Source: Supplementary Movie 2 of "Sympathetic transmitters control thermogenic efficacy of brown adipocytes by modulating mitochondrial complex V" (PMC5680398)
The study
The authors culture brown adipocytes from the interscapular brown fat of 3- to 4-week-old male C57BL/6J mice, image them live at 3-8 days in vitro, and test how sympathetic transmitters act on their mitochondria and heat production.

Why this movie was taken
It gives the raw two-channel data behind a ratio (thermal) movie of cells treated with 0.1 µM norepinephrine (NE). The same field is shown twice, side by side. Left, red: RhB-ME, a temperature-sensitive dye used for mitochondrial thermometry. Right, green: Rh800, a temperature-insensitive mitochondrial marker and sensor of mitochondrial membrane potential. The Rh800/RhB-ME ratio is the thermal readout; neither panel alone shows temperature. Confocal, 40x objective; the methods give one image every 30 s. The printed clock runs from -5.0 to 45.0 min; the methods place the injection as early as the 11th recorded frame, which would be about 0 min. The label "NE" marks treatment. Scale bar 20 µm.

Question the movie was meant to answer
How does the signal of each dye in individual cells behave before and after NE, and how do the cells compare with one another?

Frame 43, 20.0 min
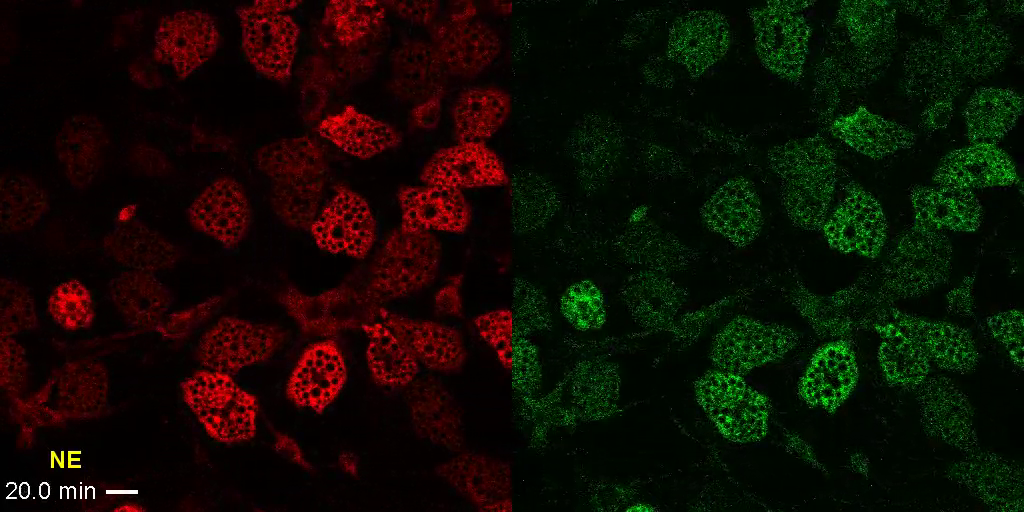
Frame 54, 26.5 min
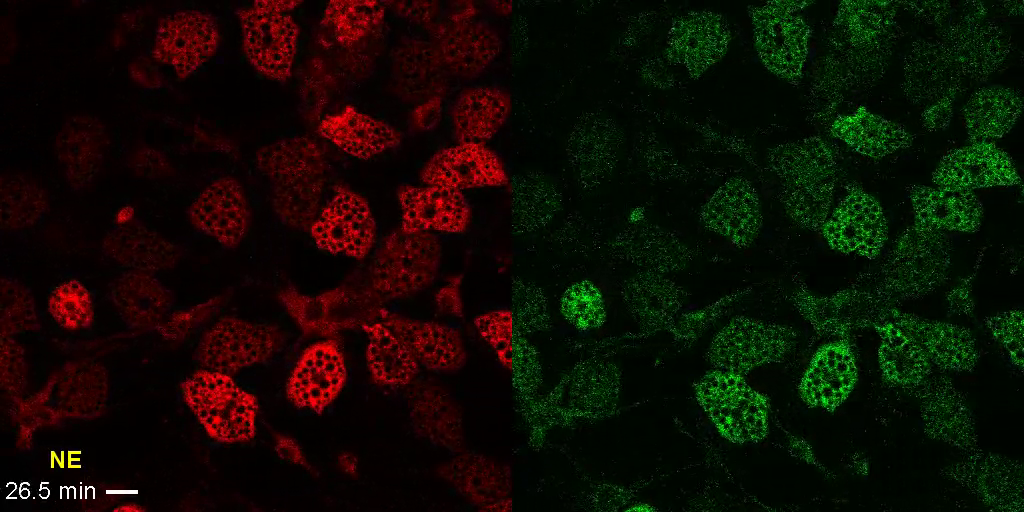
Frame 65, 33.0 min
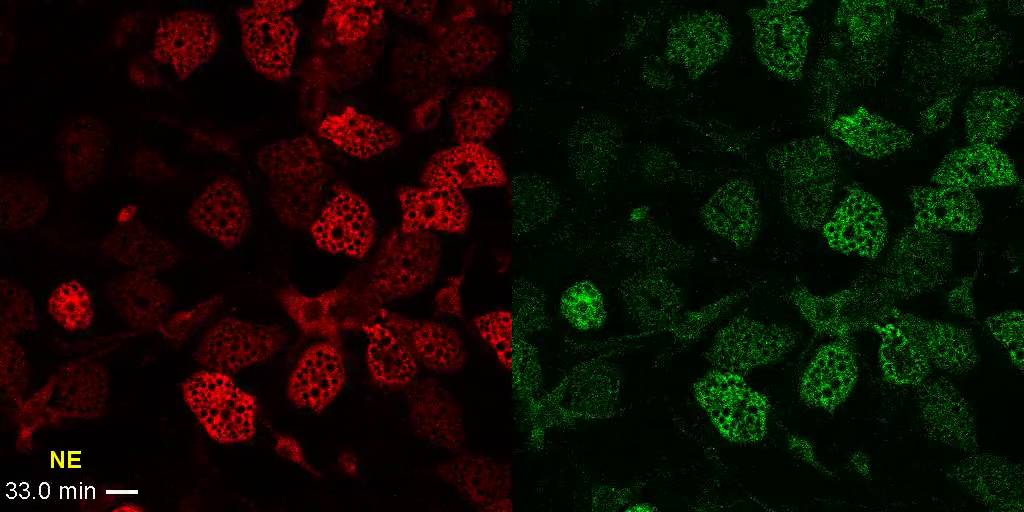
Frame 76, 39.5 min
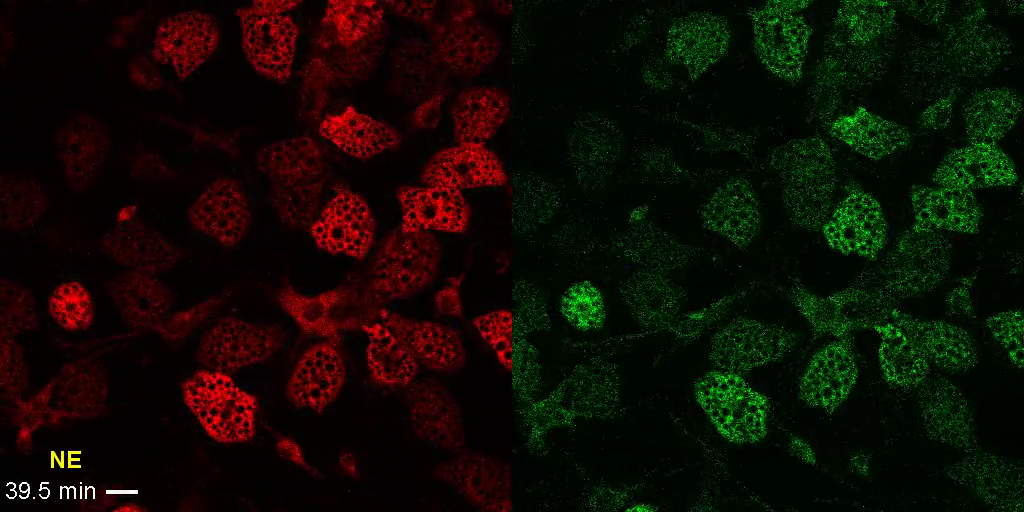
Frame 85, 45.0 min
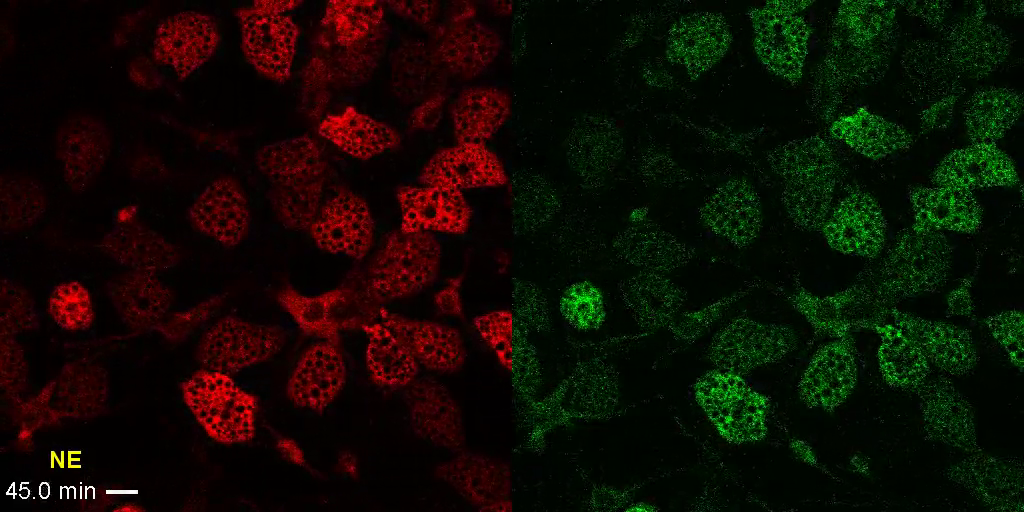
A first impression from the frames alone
Adipocytes brighten for about half an hour in norepinephrine, surge briefly, then switch abruptly to losing dye. Seen: both cells gain RhB-ME and Rh800 for 28-41 min, climb a little faster at the end, then lose about a quarter or more of their RhB-ME within a few minutes. Rh800 falls less. Droplets stay outlined and bright neighbours hold their signal, so focus drift or bleaching is an unlikely main cause. Known: UCP1 is inhibited by purine nucleotides and activated by fatty acids. Inference: a slowly accumulating signal crosses a cell-intrinsic threshold and UCP1 conductance then grows steeply. The preceding surge could be brief hyperpolarisation, or dye regaining brightness as quenching is relieved. Delayed toxicity or a permeability transition is also possible.

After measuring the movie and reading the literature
Two brown fat cells switch late
After noradrenaline, 2 of 27 scored brown fat cells looked like non-responders for about 28 and 41 minutes and then went through the same brighten-then-lose-dye sequence that 17 others had started within 14 minutes, while 8 never did in this recording.

What cannot be tested comes first. No vehicle, UCP1-null, lipolysis-inhibited or low-dye recording is available, so the cause of the late events is open, and the late events themselves are two cells in one field.

The observation holds. Cell A climbs to 1.56 times its starting RhB-ME at 28 min and has lost 45% of that by 45 min; cell B peaks at 1.9 times at 41 min and loses 29% before the film ends. Rh800 falls less. Lateral drift is at most 0.3 pixel, droplets keep their outlines, and DIC shows no sudden change. B sits on a plateau for some twenty minutes before its surge, and the surge in A is weak.

The two cells stand out only in timing. Of 27 scored regions, 19 gain, peak and fall: 17 within 14 min, A and B later. Eight never switch. The late falls are within the range of the early ones.

What is the surge? Hyperpolarisation should concentrate dye in mitochondria. Instead the ratio of mitochondria-poor to mitochondria-rich pixels rises across the peak in 19 of 19 cells and for both dyes, and on average it is already rising before the peak. Inference: dye is leaving mitochondria and brightening as it goes, as seen in neurons given FCCP (PMC3587568). Against this reading, the ratio also drifts up slowly in non-switchers C, O and U, and bright pixels still gain a little during the surge.

Other measurements went against a simple story. The raw Rh800/RhB-ME ratio ends above its pre-peak value in 14 of 19 switchers, not all. A warms in Movie 1, but B had not by 42 min. No wave was found in A or B. The NE-plus-ATP movie has early gain-then-fall in 4 of 31 regions but no late switch of this kind; 2 of 31 collapse late without a surge, which keeps light or dye toxicity alive.

The nearest known result is the isoproterenol sequence of TMRM gain, depolarisation and heating (PMC5518710). What remains new is small: in NE, two apparent non-responders enter that sequence after about half an hour. The source paper sorts cells into two populations; in the text read it does not discuss switching. By position, A is an arrowed hyperpolarised, non-thermogenic example in Fig. 1a-b, and a trace in Fig. 1d falls near 28 min. UCP1 and a threshold remain inference. A longer recording with vehicle and a lipolysis inhibitor would decide how many of the other eight are merely slow.

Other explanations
1) Imaging-light or dye toxicity, or permeability transition, in the late cells (about 0.25). For: long exposure to rhodamine dyes; late collapses are about as frequent in Movie 4 (2 of 31 ROIs) as late switches here (2 of 27); absence of a vehicle movie. Against: A's Rh800 ends near its baseline, no sudden DIC change, and the course is that of early responders. The NE+SR59230A mean is flat to 45 min, but a mean of 97 cells could hide a few.
2) Final surge is true hyperpolarisation (about 0.3). For: both dyes rise together, bright pixels also rise slightly (about 8% on average, B about 8%), and a phase-1 TMRM gain is known. Against: hyperpolarisation should raise contrast, and on average contrast falls before the peak.
3) Fission, swelling or out-of-focus light lowering contrast (about 0.1 as sole cause). For: fission and swelling accompany activation in print; contrast drifts in some non-switchers. Against: would not alone give a 29-45% loss of signal.
4) Focus drift, bleaching, display change (below 0.03): neighbours hold, shapes hold.
5) Dye released by early cells feeding the slow gain of others (about 0.3 as contributor). The stromal region rises from 18 to 89. It would not explain the switch.
6) Uneven NE arrival (below 0.05): most traces begin to gain at about 1-3 min and latency has no trend in x or y.

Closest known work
Nearest: PMC5518710 (opened; Hou et al. 2017), isoproterenol on cultured brown adipocytes: phase 1 moderate TMRM gain, phase 2 depolarising wave, phase 3 further depolarisation, heating following. Same order of events. Left as new: in NE, 2 of 27 cells enter this order after 28 and 41 min, having looked like non-responders; and the brief surge coincides with dye spreading out of mitochondria. I found no such latencies in the passages read; a word search for latency terms gave no match. Differs: their wave within the cell was not found in A (R2 0.01, p 0.89) or clearly in B (p 0.07), at 30 s sampling.
PMC3983686 (opened): NE leaves some cells not depolarised; depolarisation wave of 12 um/min with NE plus palmitate; orlistat lowers the depolarising fraction. No late-switch traces in passages read.
PMC9449420, PMC5719795 (opened): same group; two potential populations in the former, low NE efficacy in the latter; no switching in passages read.
PMC3587568 (opened): neurons, FCCP; whole-cell TMRM brightens as dye unquenches on leaving mitochondria. Same optics as proposed for the surge; other cell, 100 nM dye against 20 nM.
PMC7334226 (opened): calcium overload and permeability transition in NCLX-null cells; a rival route. PMC5431191: not opened, abstract only.

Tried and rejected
Drift, saturation, repeated frames and focus as causes. Latency predicted by starting brightness in either dye, size or position: none (p 0.36-0.92); starting Rh800/RhB-ME ratio rho -0.42, p 0.03, one of six tests, so weak. Wave in A or B: not found; four of 19 cells gave plane fits with p below 0.05 (M, N, a, d). Movie 4 ROIs 25 and 10 as repeats: rejected, no surge and both dyes collapse. ROI 36 there was the text label. Sudden change of shape in DIC at the switch: not seen.

